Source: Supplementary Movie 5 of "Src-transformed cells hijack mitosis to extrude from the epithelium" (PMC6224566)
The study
The authors switch on the oncogene vSrc in scattered cells of the enveloping layer (EVL), the simple squamous epithelium covering the early zebrafish embryo, and study how transformed cells are removed from it.

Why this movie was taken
It follows chromatin in live vSrc cells. Embryos carrying tamoxifen-inducible Gal4 in the EVL (Krt18:KalTA4-ERT2) were injected with dUAS:myr-Cherry-vSrc;H2B-GFP, which drives both products from one bidirectional element. Green is H2B-GFP (histone 2B, chromatin); red is myr-Cherry-vSrc, carrying a membrane-targeted Cherry marker. This is a single panel with both channels merged, from confocal imaging; the companion Movie 6 shows green only. Tamoxifen was added at 50–70% epiboly and embryos were mounted about 2 h later. Movies were taken over 4 h; the frame interval is not given and no clock is printed. The bar at lower right is only a colour scale labelled "Time". Scale bar 50 µm.

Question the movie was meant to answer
How do the shape, extent and location of the H2B-GFP signal change over time in vSrc-expressing cells, and what becomes of those cells?

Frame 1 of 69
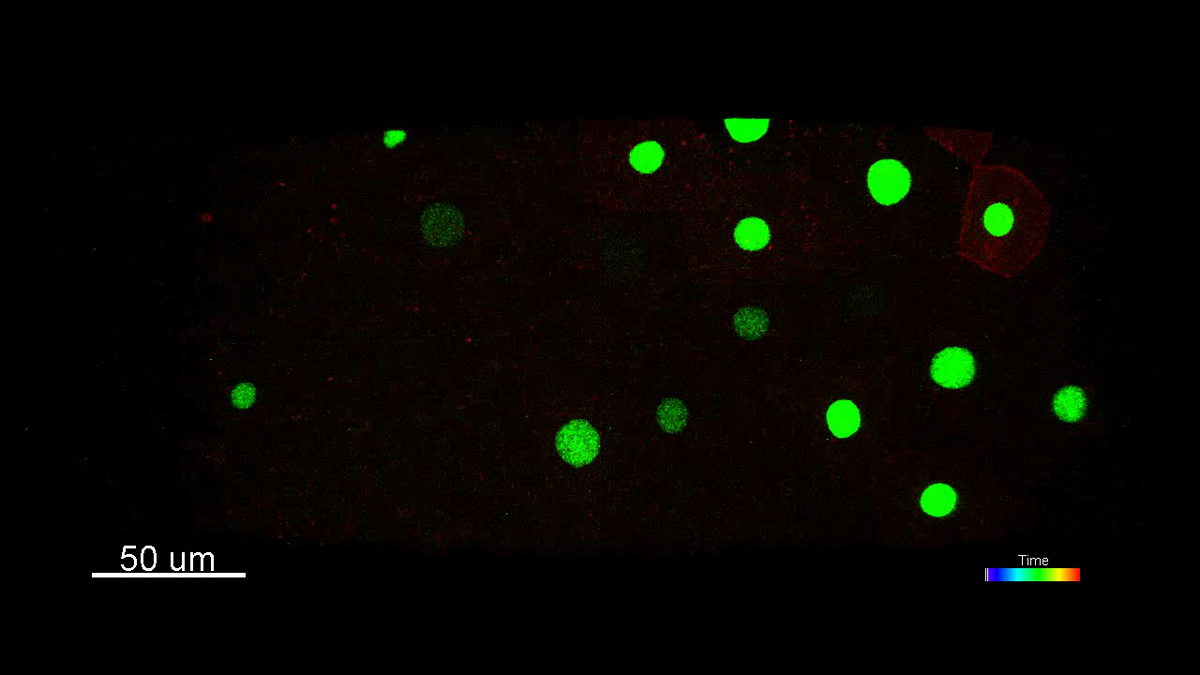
The enveloping layer is a one-cell-thick sheet of flat, polygonal cells, joined by tight junctions and cadherin adhesions, that seals the zebrafish embryo while it spreads over the yolk. Tamoxifen has let KalTA4-ERT2 enter EVL nuclei and drive one bidirectional element, so cells that inherited the injected DNA make both the vSrc kinase and H2B-GFP. From other work, active Src loosens junctions and remodels actomyosin, and epithelia often expel such cells. H2B-GFP sits in nucleosomes, so it can reveal whether their chromatin divides, condenses, fragments or leaves the nucleus.

About two hours after induction, expression is well under way but uneven: roughly fifteen scattered nuclei range from barely detectable to saturated, probably reflecting mosaic plasmid dose and induction timing. Nearly all are smooth, compact interphase discs about 8–15 µm across, with no mitotic figures; one small, lobed body at the upper edge may be condensed or partly out of view. Saturation hides chromatin texture in the brightest. Myr-Cherry-vSrc clearly outlines only one whole cell, still flat and polygonal around an intact nucleus, and part of a neighbour. Elsewhere it is faint, perhaps because Cherry matures slowly or is spread thinly over the membrane. The unlabelled neighbours are invisible here.

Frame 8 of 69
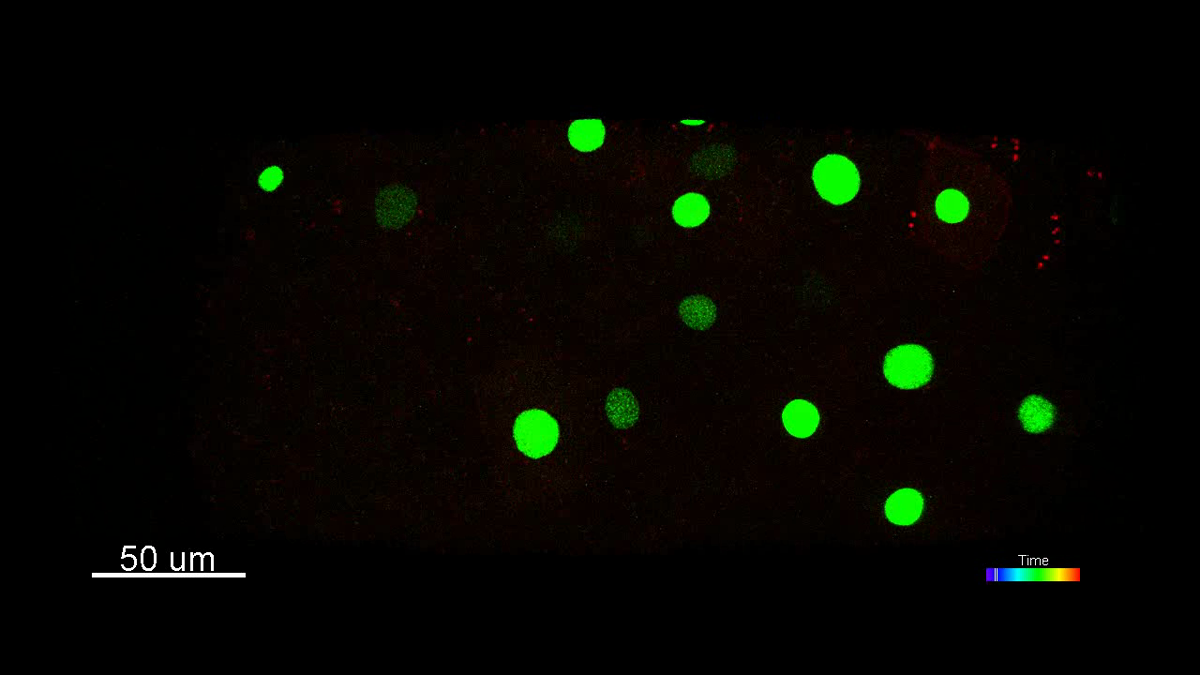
The transformed cells are still building up product, and their chromatin remains interphase-like. One lower nucleus has gone from grainy to near-saturated, and another to its right is filling in, so the bidirectional element is probably still being transcribed and new H2B-GFP loaded into nucleosomes. No nucleus divides or fragments.

Most labelled nuclei drift the same way, but by 11 to 21 µm depending on where they lie, so their spacing changes, as expected if a curved embryo turns under the objective; the nucleus lost at the far edge slid out of view rather than dying. The small bright nucleus near the upper edge moves about 40 µm, well beyond the sheet's drift, so its cell may be loosely attached or in another layer. It now looks smooth and oval, which weakens my suggestion that it was condensed.

The outlined cell loses myr-Cherry-vSrc signal steadily, by more than half above background, while its nucleus stays intact and the background holds. Bleaching, membrane trafficking or falling expression could explain this; a sudden focus shift is less likely. Bright Cherry-channel puncta appear around it, possibly vesicles or cell fragments, but their source is unclear.

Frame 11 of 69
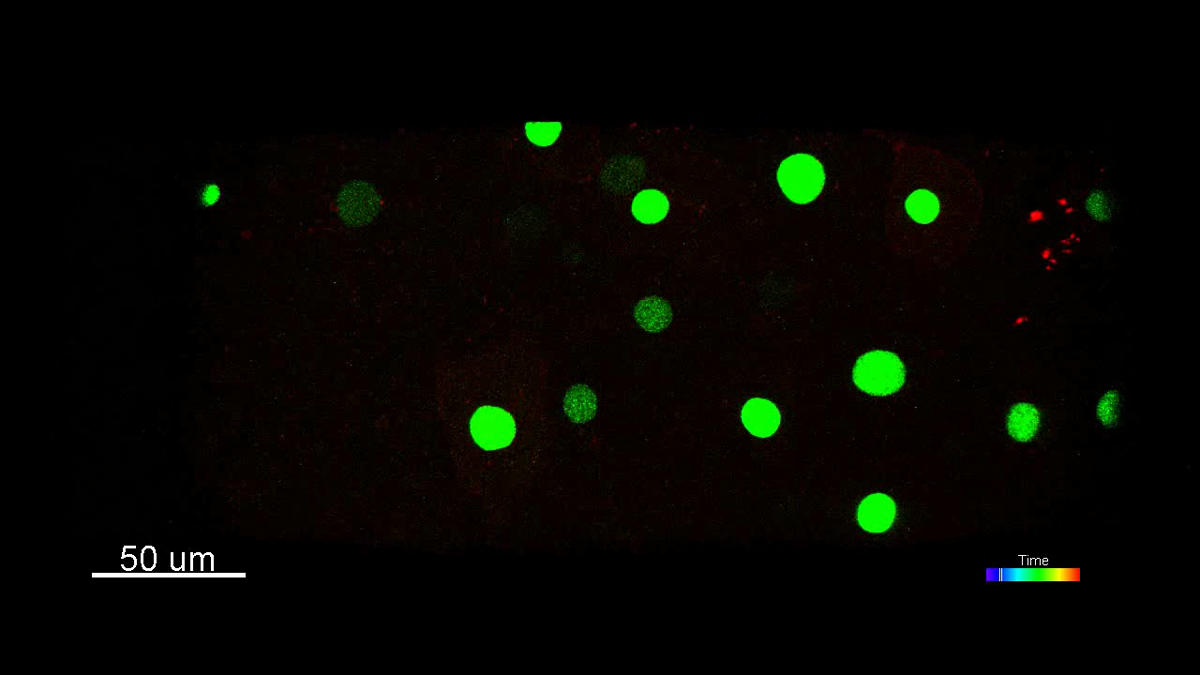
The vSrc cells keep intact, interphase-like chromatin: no nucleus divides, fragments or spreads its H2B-GFP beyond a smooth outline. A faint myr-Cherry-vSrc haze now fills a broad polygonal area around the bright lower nucleus, suggesting that this cell is still flat and within the sheet; the originally outlined cell also remains faintly visible.

The labelled nuclei shift together, but by about 13 µm in the middle and only about 4 µm near the incoming side, where two grainy nuclei roll into view. The nuclei there look narrow. This fits a curved embryo rolling under the objective better than cell migration.

The small nucleus at the opposite edge moves about 20 µm and shrinks. It could be condensing, but tilting or leaving the imaged volume is equally plausible.

Bright Cherry-channel puncta rearrange from frame to frame and contain no detectable H2B-GFP, so they are probably mobile vesicles or debris rather than nuclear fragments.

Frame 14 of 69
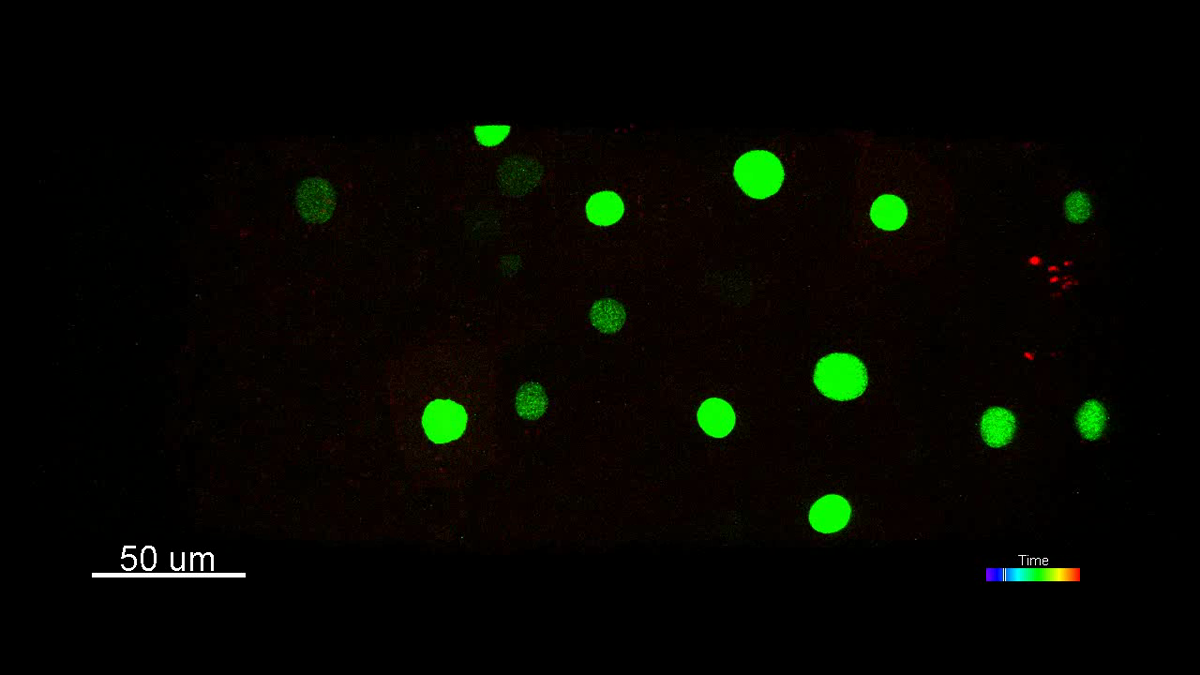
The transformed cells are still in the pre-extrusion state: their chromatin remains one compact, smooth-edged interphase mass, with no division, condensation or fragmentation, and the flat cell around the bright lower nucleus keeps its faint myr-Cherry-vSrc haze.

The embryo keeps rolling, carrying most nuclei about 15 µm but those at the incoming edge only 6–8 µm. The small nucleus at the opposite edge vanishes in one step without leaving H2B-GFP fragments, so it probably rolled out of view; its fate is unknown.

One dim, grainy nucleus advances steadily by about 34 µm, slipping past a bright neighbour by some 18 µm. Junction-bound EVL cells should not pass each other this way, so it probably lies in another layer or its cell has loosened from the sheet.

The Cherry-channel puncta and a lone companion shift together by roughly 12 µm, across the nuclear drift. This coherence suggests one moving cell or a patch of debris outside the sheet, rather than independent vesicles.

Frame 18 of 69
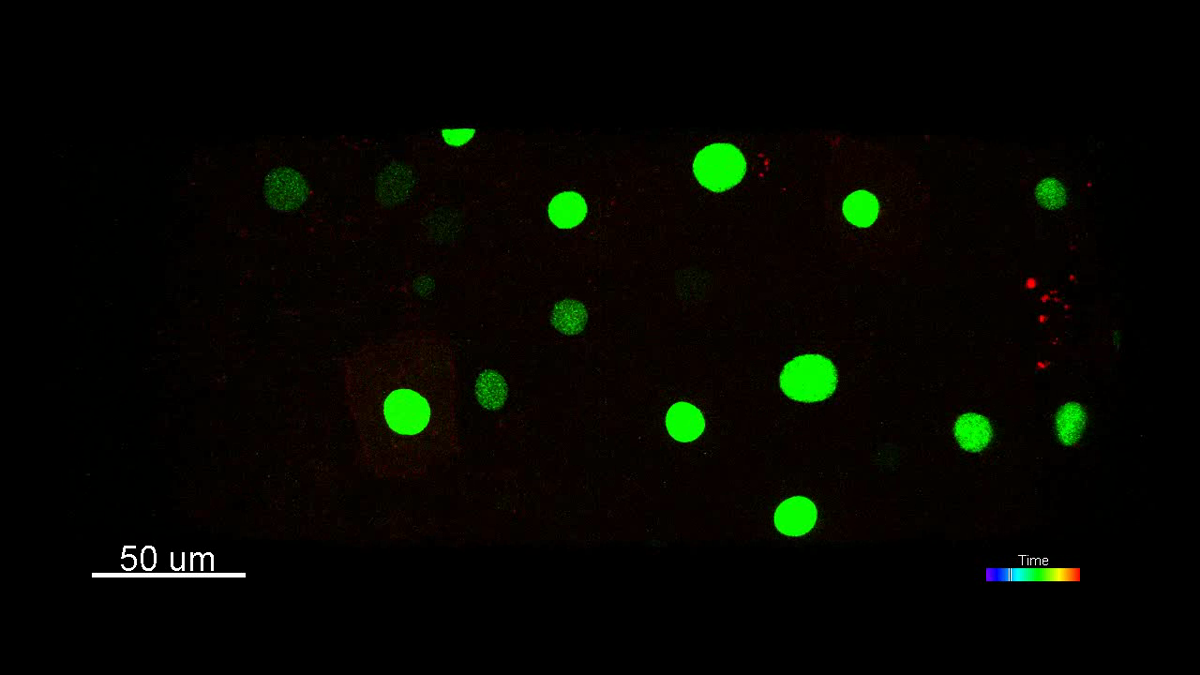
The vSrc cells still keep their chromatin whole: each established H2B-GFP body stays compact and smooth-edged, with no sign of division, condensation or fragmentation. The flat cell around the bright lower nucleus now shows a clearer myr-Cherry-vSrc field, roughly 35 by 45 µm with straight sides. It is therefore still spread and fitted against unlabelled neighbours, and its kinase is probably still accumulating as Cherry matures, though focus may contribute.

The sheet drifts about 12 µm, less near the edge where nuclei enter. The dim runaway nucleus advances steadily by some 40 µm, and a second, smaller dim nucleus moves about 28 µm in the same direction. Two nuclei moving alike favours a separate moving layer, perhaps deep cells with leaky expression, over one loosened vSrc cell.

The Cherry-channel puncta now scatter and their lone companion moves differently, weakening my single-moving-cell reading. A brief bead-like row elsewhere could be one drifting particle caught in successive optical sections.

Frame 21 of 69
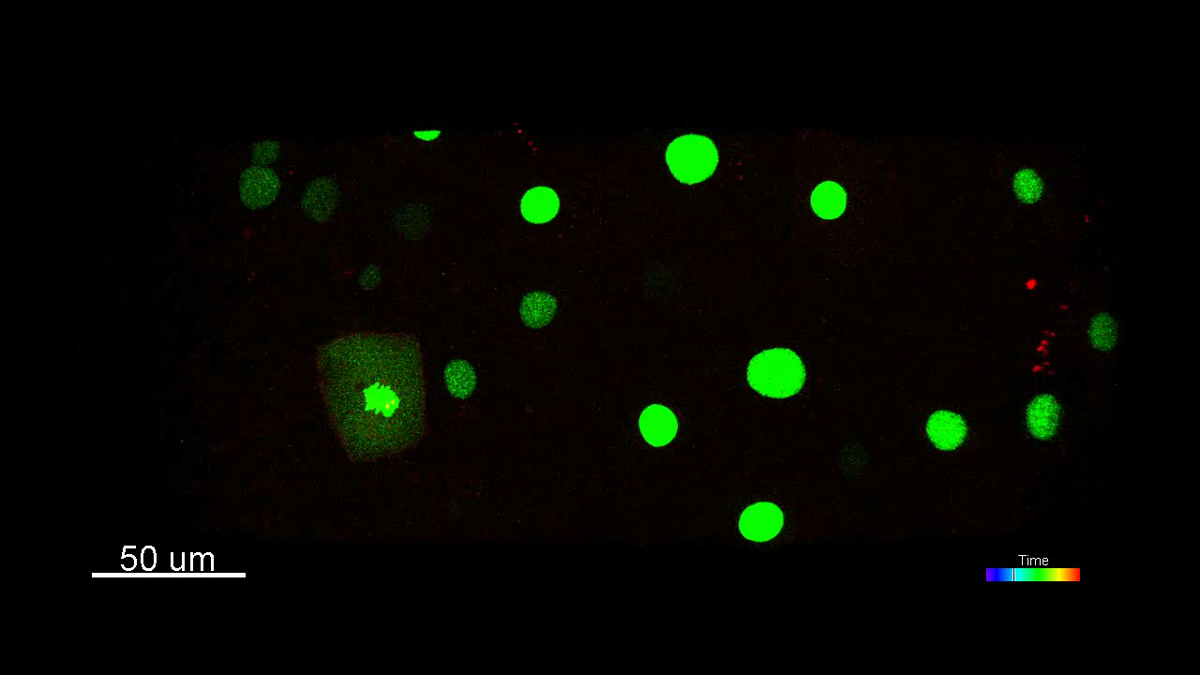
The vSrc cell around the bright lower nucleus has probably entered mitosis, the first large chromatin change in the movie. Its nucleus is slightly broadened but still whole one frame before it abruptly gives way. The smooth 15 µm disc becomes a ragged mass about 11 µm across, while diffuse H2B-GFP fills the cell to its myr-Cherry-vSrc border. This fits nuclear envelope breakdown: condensed chromosomes retain nucleosomal H2B-GFP, while excess unincorporated histone, normally held in the nucleus, escapes into the cytoplasm.

The finger-like projections look like chromosome arms in prometaphase. Nuclear rupture with condensation in a dying cell remains possible; separation into two masses would settle it. The cell stays polygonal, about 35 by 42 µm, with little rounding or shrinkage and no visible sign of extrusion. Its sharp boundary suggests that the plasma membrane is still retaining the released histone.

Other labelled nuclei remain intact, drifting about 10 µm. The two faster dim nuclei again outrun them, by differing amounts, consistent with a separate layer.

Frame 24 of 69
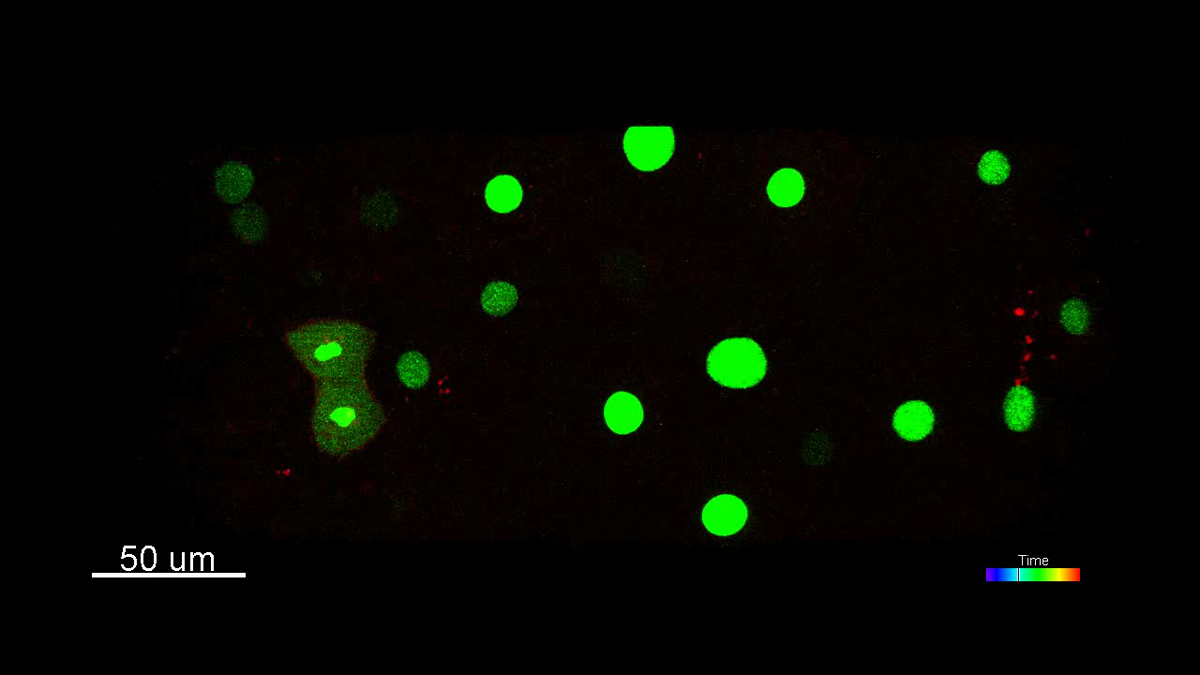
The dividing vSrc cell completes chromosome segregation and begins cytokinesis, which confirms mitosis over death by nuclear rupture. Its ragged chromosomes first gather into an oblique bar, resembling a metaphase plate seen edge-on. One frame later they are two compact H2B-GFP masses about 19 µm apart, then about 22 µm apart as the cell pinches from both sides to a waist about 14 µm wide. Spindle forces probably separated the chromatids, and a contractile actomyosin ring is now drawing in the furrow.

The spindle lies in the plane of the sheet, roughly along the cell's longer axis, as in other work on normal EVL divisions. Both daughters therefore stay in the sheet, with no visible extrusion. Diffuse H2B-GFP fills both lobes, as expected before nuclear envelopes re-form and re-import it.

Thus vSrc does not prevent this cell from dividing, though whether it triggered the division is unknown. Other nuclei remain intact, and the dim runaway nucleus still outruns the sheet, about 24 µm against 11 µm.

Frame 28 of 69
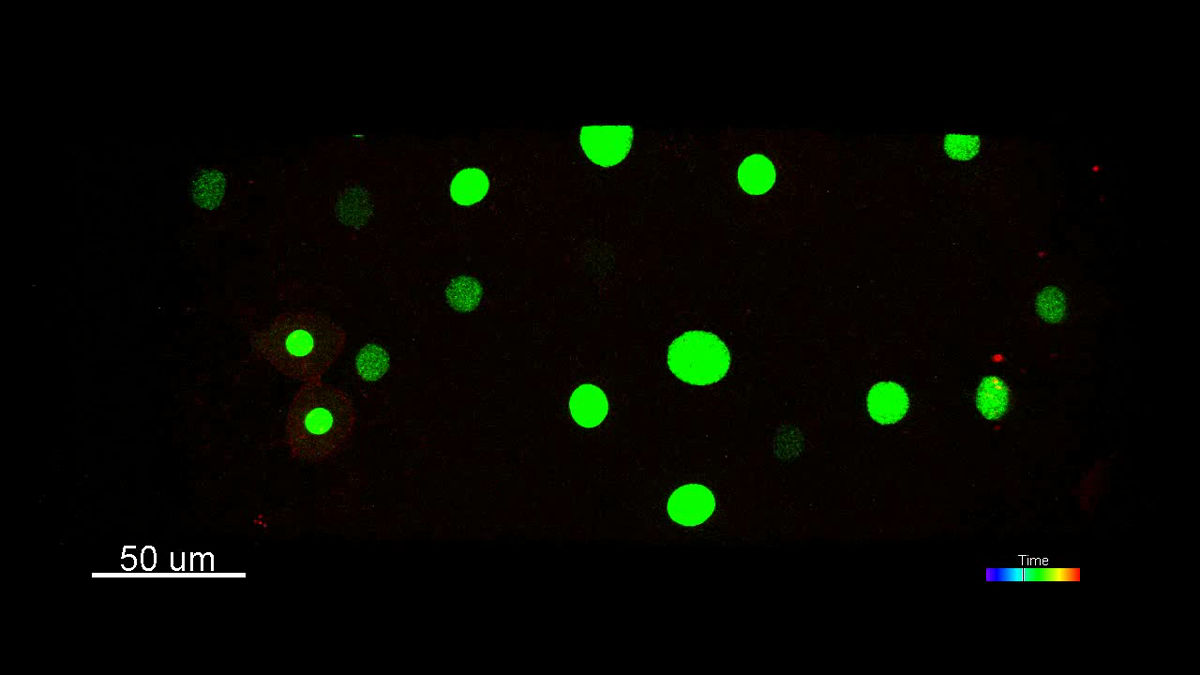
The divided vSrc cell completes mitotic exit and returns to interphase as two daughters. One frame after furrowing, both chromosome masses are already smooth and compact and the diffuse H2B-GFP has fallen sharply; by now each nucleus is a round disc about 9 µm across in nearly dark cytoplasm. Re-formed nuclear envelopes have probably re-imported the free histone, so its earlier release was reversible, unlike death-related leakage. The nuclei move from about 22 to 26 µm apart, and the waist narrows to a thin contact carrying myr-Cherry-vSrc. Whether abscission is complete is unresolved. Both daughters stay broad, roughly 22–29 µm across, with no visible sign of extrusion.

Other established nuclei remain whole. The largest broadens slightly, from about 20 to 21 µm, and shows some mottling, too little to call a cell-cycle change.

The dim runaway nucleus turns patchy and disappears at the edge; it probably left the imaged volume. Cherry-channel puncta now overlap one nucleus, probably lying above or below it.

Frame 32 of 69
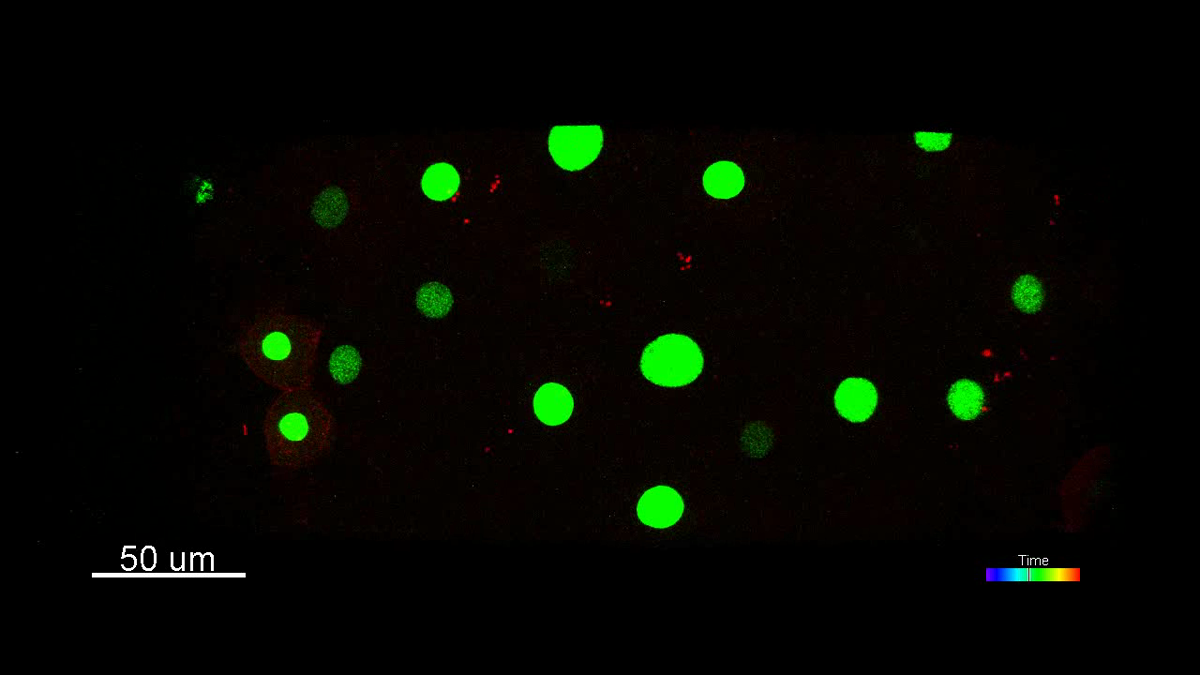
A second transformed cell, near the edge where the sheet rolls out of view, condenses its chromatin. Its grainy nucleus, about 13 µm across, narrows to about 7 µm on one axis, then within one frame loses its smooth outline and becomes bright, irregular clumps lined up as an oblique bar about 11 by 5 µm; the clumps now span only about 4–8 µm. Total H2B-GFP hardly changes as the bar forms, so the same histone is being packed into less volume. The ragged bar resembles the first cell's prometaphase and plate, so mitosis is likely, but apoptotic condensation and fragmentation could look similar here. No paired masses are visible, and edge tilt could hide part of the nucleus. The runaway nucleus that turned patchy nearby may likewise have been condensing, rather than simply leaving view.

The earlier daughters keep smooth interphase nuclei about 27 µm apart, with myr-Cherry-vSrc outlining broad cells that still touch, so neither is visibly extruding. The largest nucleus holds at 20–21 µm.

Cherry-channel puncta now appear in clusters far from any visibly Cherry-outlined cell and jump between frames, favouring drifting debris over cell-bound vesicles.

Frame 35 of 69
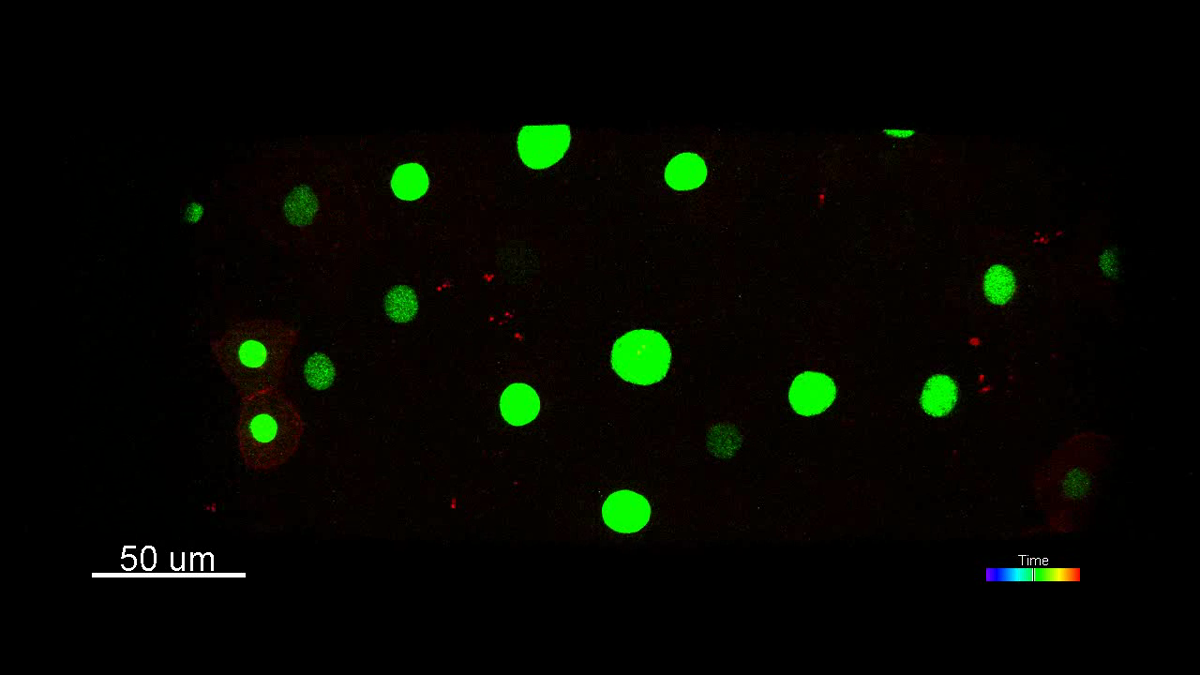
The second cell that condensed its chromatin, at the outgoing edge of the view, probably went through mitosis. Its ragged clumps give way within one frame to a single bright, compact, slanted body about 4 by 6 µm and displaced some 6 µm along the sheet, more than its neighbours moved. It then becomes a dimmer, smooth-edged oval about 6–7 µm long. Tightly packed chromosomes followed by decondensation inside a new nuclear envelope would give this order. The sideways jump fits one anaphase set moving poleward, but no sister mass is visible, so death with a single shrunken nucleus, or loss of signal at the tilted edge, is not excluded.

The first pair of daughters remain in interphase with 9 µm nuclei about 25 µm apart, still broad and touching. The other established nuclei stay whole.

A cell rolling in at the opposite edge now shows a clear myr-Cherry-vSrc field but a dim, grainy nucleus, showing that the two products do not scale together from cell to cell, so H2B-GFP brightness is only a rough guide to vSrc dose.

